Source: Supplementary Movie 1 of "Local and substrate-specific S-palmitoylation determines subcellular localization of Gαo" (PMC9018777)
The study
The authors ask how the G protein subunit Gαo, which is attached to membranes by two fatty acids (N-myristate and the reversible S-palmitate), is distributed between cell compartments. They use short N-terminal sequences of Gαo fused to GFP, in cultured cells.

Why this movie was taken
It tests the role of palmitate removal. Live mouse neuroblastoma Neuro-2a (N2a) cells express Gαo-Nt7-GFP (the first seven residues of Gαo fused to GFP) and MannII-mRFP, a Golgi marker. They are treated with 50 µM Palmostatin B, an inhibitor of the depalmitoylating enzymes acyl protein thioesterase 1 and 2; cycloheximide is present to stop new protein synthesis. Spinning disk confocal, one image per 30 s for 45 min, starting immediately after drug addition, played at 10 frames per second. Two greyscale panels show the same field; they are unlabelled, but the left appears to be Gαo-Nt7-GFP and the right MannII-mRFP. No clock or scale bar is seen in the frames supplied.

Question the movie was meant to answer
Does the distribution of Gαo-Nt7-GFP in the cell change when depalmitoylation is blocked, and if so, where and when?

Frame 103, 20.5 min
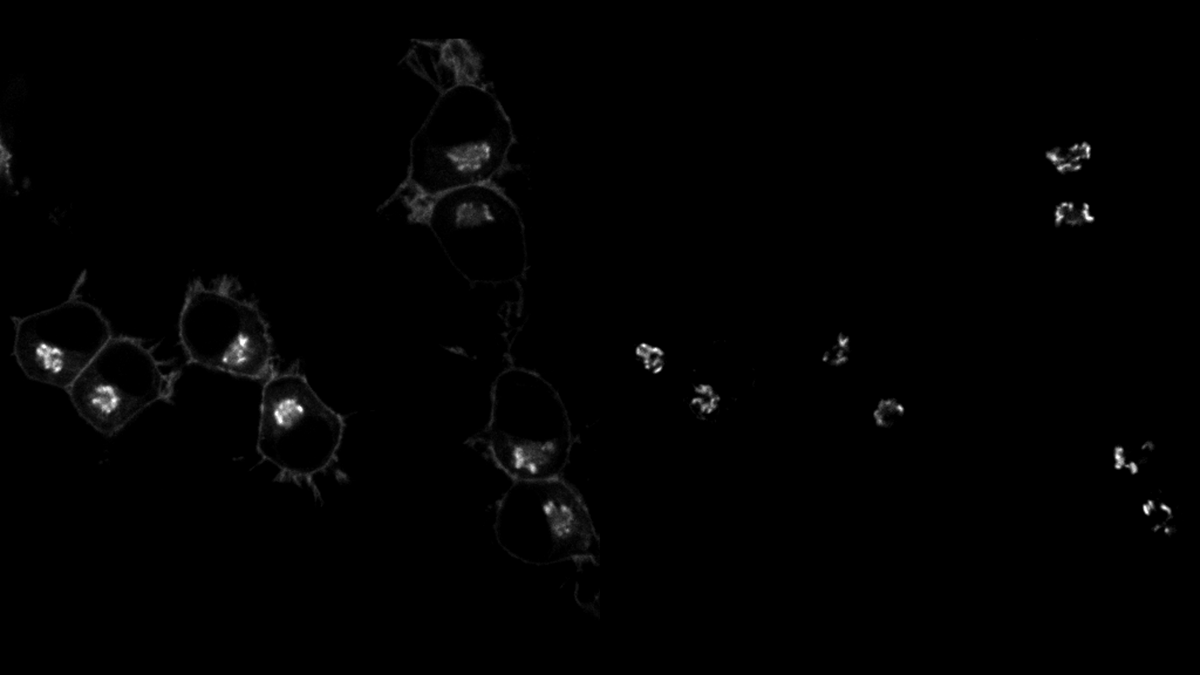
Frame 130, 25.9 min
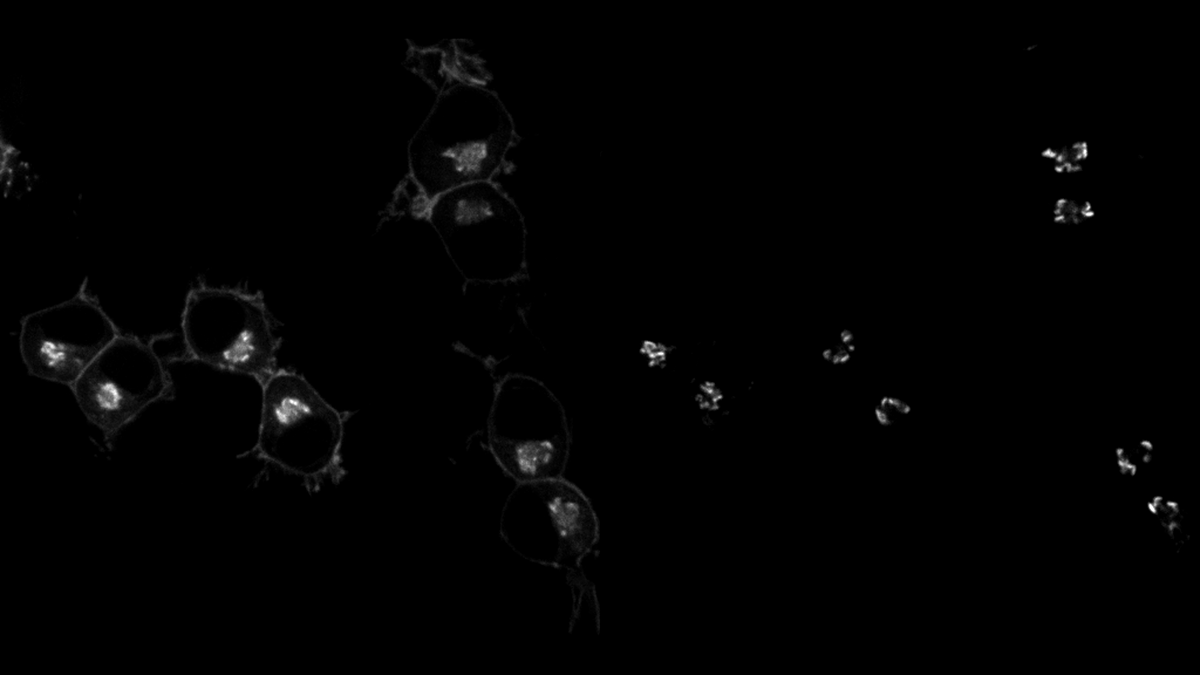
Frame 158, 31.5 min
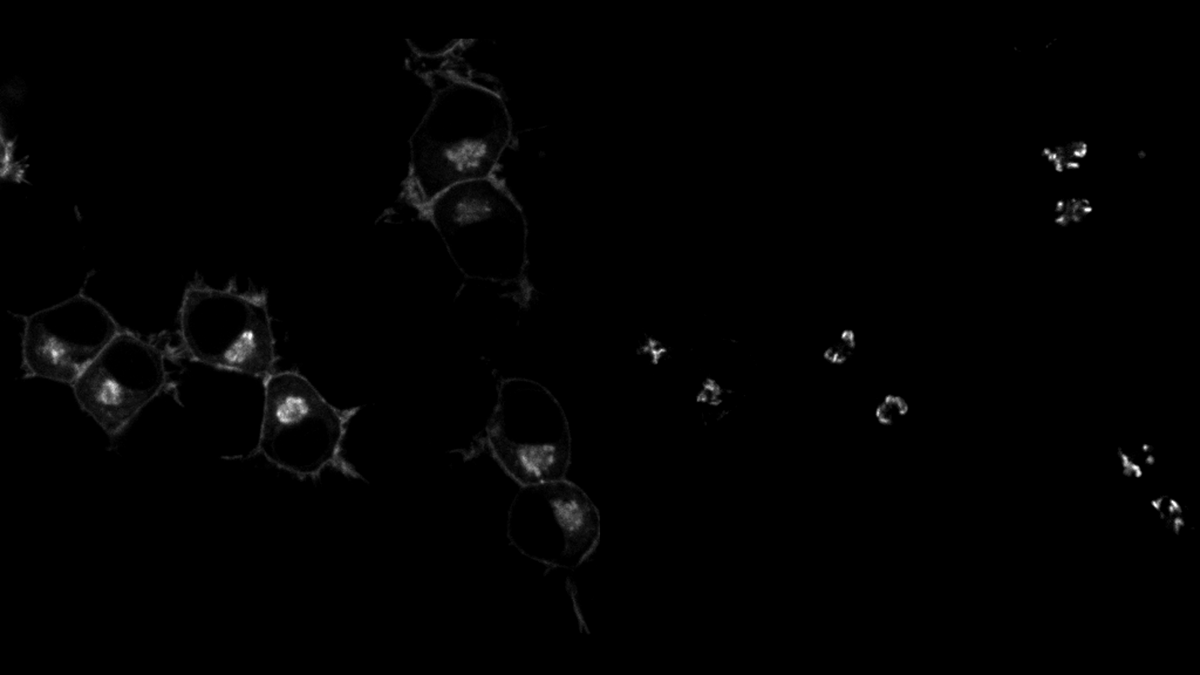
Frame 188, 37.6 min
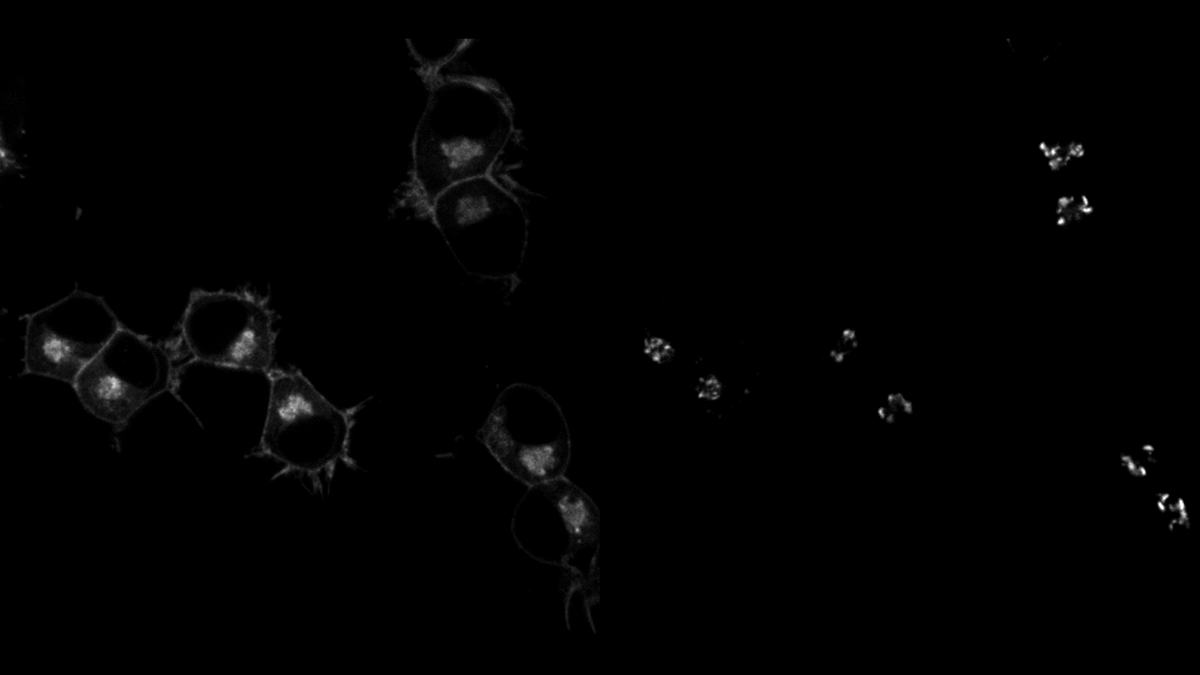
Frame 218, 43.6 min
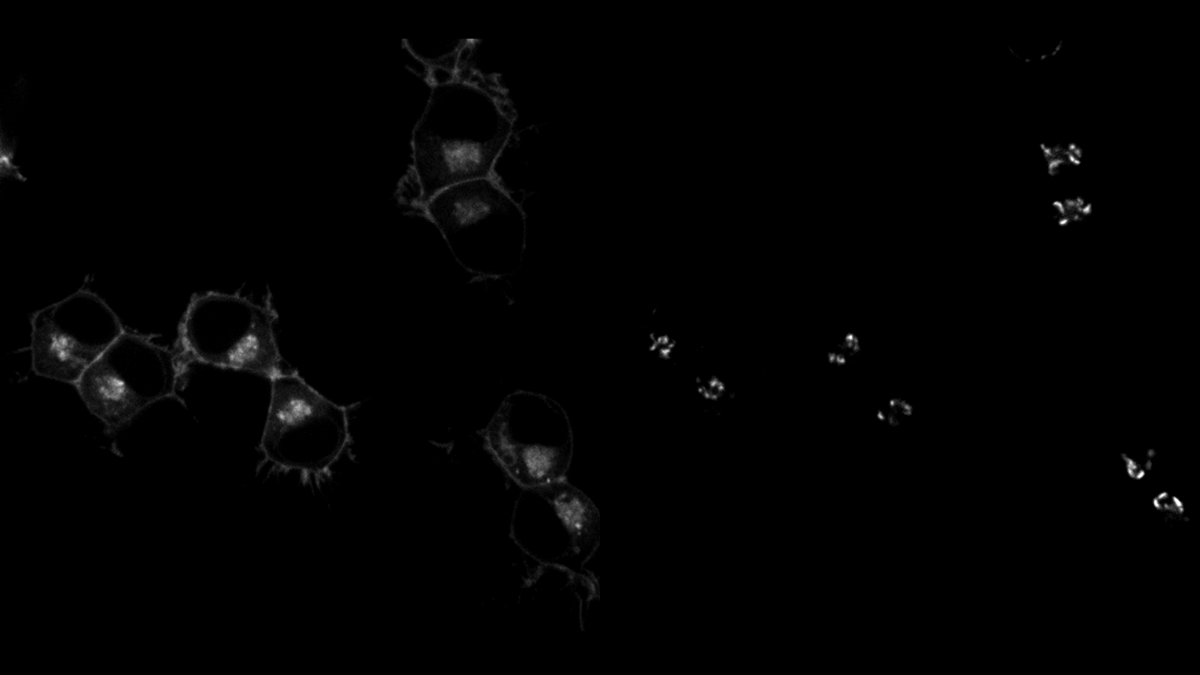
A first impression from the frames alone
Reporter leaving the Golgi ends up mainly in cytoplasmic haze, with little gain at free plasma membrane. Seen: haze outside the nucleus increases while nuclei stay dark and most free edges change little. In the left-hand group the earlier notes give a Golgi share falling from about half to a third with level total. Established: in the simple Ras-type cycle, palmitoylated protein is exported toward the plasma membrane, and blocking depalmitoylation randomises it over membranes with time. Inference: the haze may be unresolved endosomes, vesicles or ER, so the result fits entropic spread over all membranes better than one-way export to the surface. A faint soluble pool is not excluded.

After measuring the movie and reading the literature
Golgi-held reporter spreads into cytoplasm, not cell edge
When palmitate removal is blocked, cytoplasm outside the Golgi brightens in all eight cells measured while free cell edges take up almost none of the signal, which the source paper already reports.

What the haze is made of could not be tested: there is no ER or endosome marker, FRAP, permeabilisation, z-stack or control movie. The test of a matched Golgi loss was run, and only 5 of 8 cells pass it.

What is seen is simpler. Gαo-Nt7-GFP begins mostly on the Golgi with a weak rim. Over 45 minutes of Palmostatin B, cytoplasm outside Golgi, nucleus and edge gains signal in 8 of 8 cells, more than the free edge in 8 of 8; the free edge gains in only 2. Nuclei stay black, though the display clips low values. The first reader's picture is therefore right.

Its account of the source is only partly right. Golgi and total signal first rise for 10 to 15 minutes, so the total is not level throughout. From then to the end the eight cells together lose 77 thousand units from the Golgi and gain 102 in inner cytoplasm and about none at free edges. But cells 6 and 7 gain haze without Golgi loss, and cell 4 loses Golgi signal without inner gain. Edge peak brightness rises by 36 to 74 per cent in cells 3, 5 and 8. Contact zones gain 35 thousand in one measure and lose share in another, so plasma membrane at contacts is unresolved. The left group alone gives Golgi 0.47 to 0.29, inner 0.35 to 0.55 and free edge 0.105 to 0.10 of the total, stable to mask size and black point. The MannII marker stays sharp, which excludes defocus.

In the one other movie opened, MGNC under the same drug, haze rises with a flat edge, yet Golgi signal rises as well. Control cells, seen only as stills, show no obvious haze.

Spread over cytoplasmic membranes is the favoured cause, at about 55 per cent. The drug raises palmitate on the reporter about 1.6-fold, which argues against simple loss of the anchor. Yet nearly half the untreated reporter is cytosolic by fractionation, and the C3N mutant is cytosolic but outside the nucleus, so dark nuclei prove little. Endosomes or carriers remain open.

The paper already says this: Golgi signal 'diffused over the surrounding area', PM was not affected, which argues against Golgi-to-PM flow. Fig. 2l shows these cells, Fig. 2n the loss of co-localization, and Supp. Fig. 2n the unchanged PM. Only a budget from one field and an untested early rise remain, so the finding is scored as in the source paper.

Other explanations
1) Post-Golgi carriers or recycling endosomes rather than general spread: granular haze, and rings and dots beside the Golgi of cell 7 at the end. Not separable without markers. About 20 %.
2) Soluble or weakly bound pool: for, about half the reporter is cytosolic at baseline and C3N is cytosolic yet outside the nucleus, and the black clip could hide a faint pool; against, nuclei stay at 0-0.5 and palmitate labelling rises. About 15 %.
3) Mainly one-way export to the surface: against, free edge up in 2 of 8 cells and summed change about zero, and the paper's 20-cell plot is about 1.1-fold in drug and DMSO alike. For, contact zones gain in the sum, edge peaks rise in cells 3, 5 and 8, and one plane misses upper and lower surfaces. About 7 %.
4) Imaging artefact: defocus and glare do not fit; DMSO stills keep a Golgi pattern. About 3 %.
5) Golgi disassembly: MannII stays compact. Low, and not separately scored.

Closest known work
PMC9018777 (source, opened) is the nearest: same movie, same observation, same conclusion against export. Left over: the per-cell budget and an early rise of Golgi and total signal.
PMC4755737 (opened, passages): Palmostatin B blocks N-Ras depalmitoylation and hits ABHD17; ABHD17A overexpression moves N-Ras inward. Same drug and cycle, different protein and direction.
PMC12804145 (opened, passages): describes the acyl cycle as what keeps Ras from randomising over membranes; uses 2BP and relocated PATs on endogenous heterotrimers and finds little redistribution. It blocks addition, not removal.
PMC2994833 (opened, passages): GAP-43 deacylation by APT2, with recycling-endosome itinerary; different protein, no Palmostatin in the passages found.
Rocks 2010 and Dekker 2010 were met only as citations and not opened.

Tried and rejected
First watershed failed; second leaked inward late in cells 1, 3, 7, so budgets use outer masks with a nearest-cell partition or the left group. Rejected: defocus, Golgi glare, black-point offset as cause of the flat edge. Rejected from the first reader: 'level total' (false for the first 15 min). Rejected from my first draft: a Golgi loss matched by haze as a general rule (holds in 5 of 8). Weak test: nuclei of two bright Movie 2 cells are readable and show no sustained filling (16->25->18; 9->6->11), hand-placed regions. The paper was first opened in a check, before measuring was complete, so the analysis was not blind.

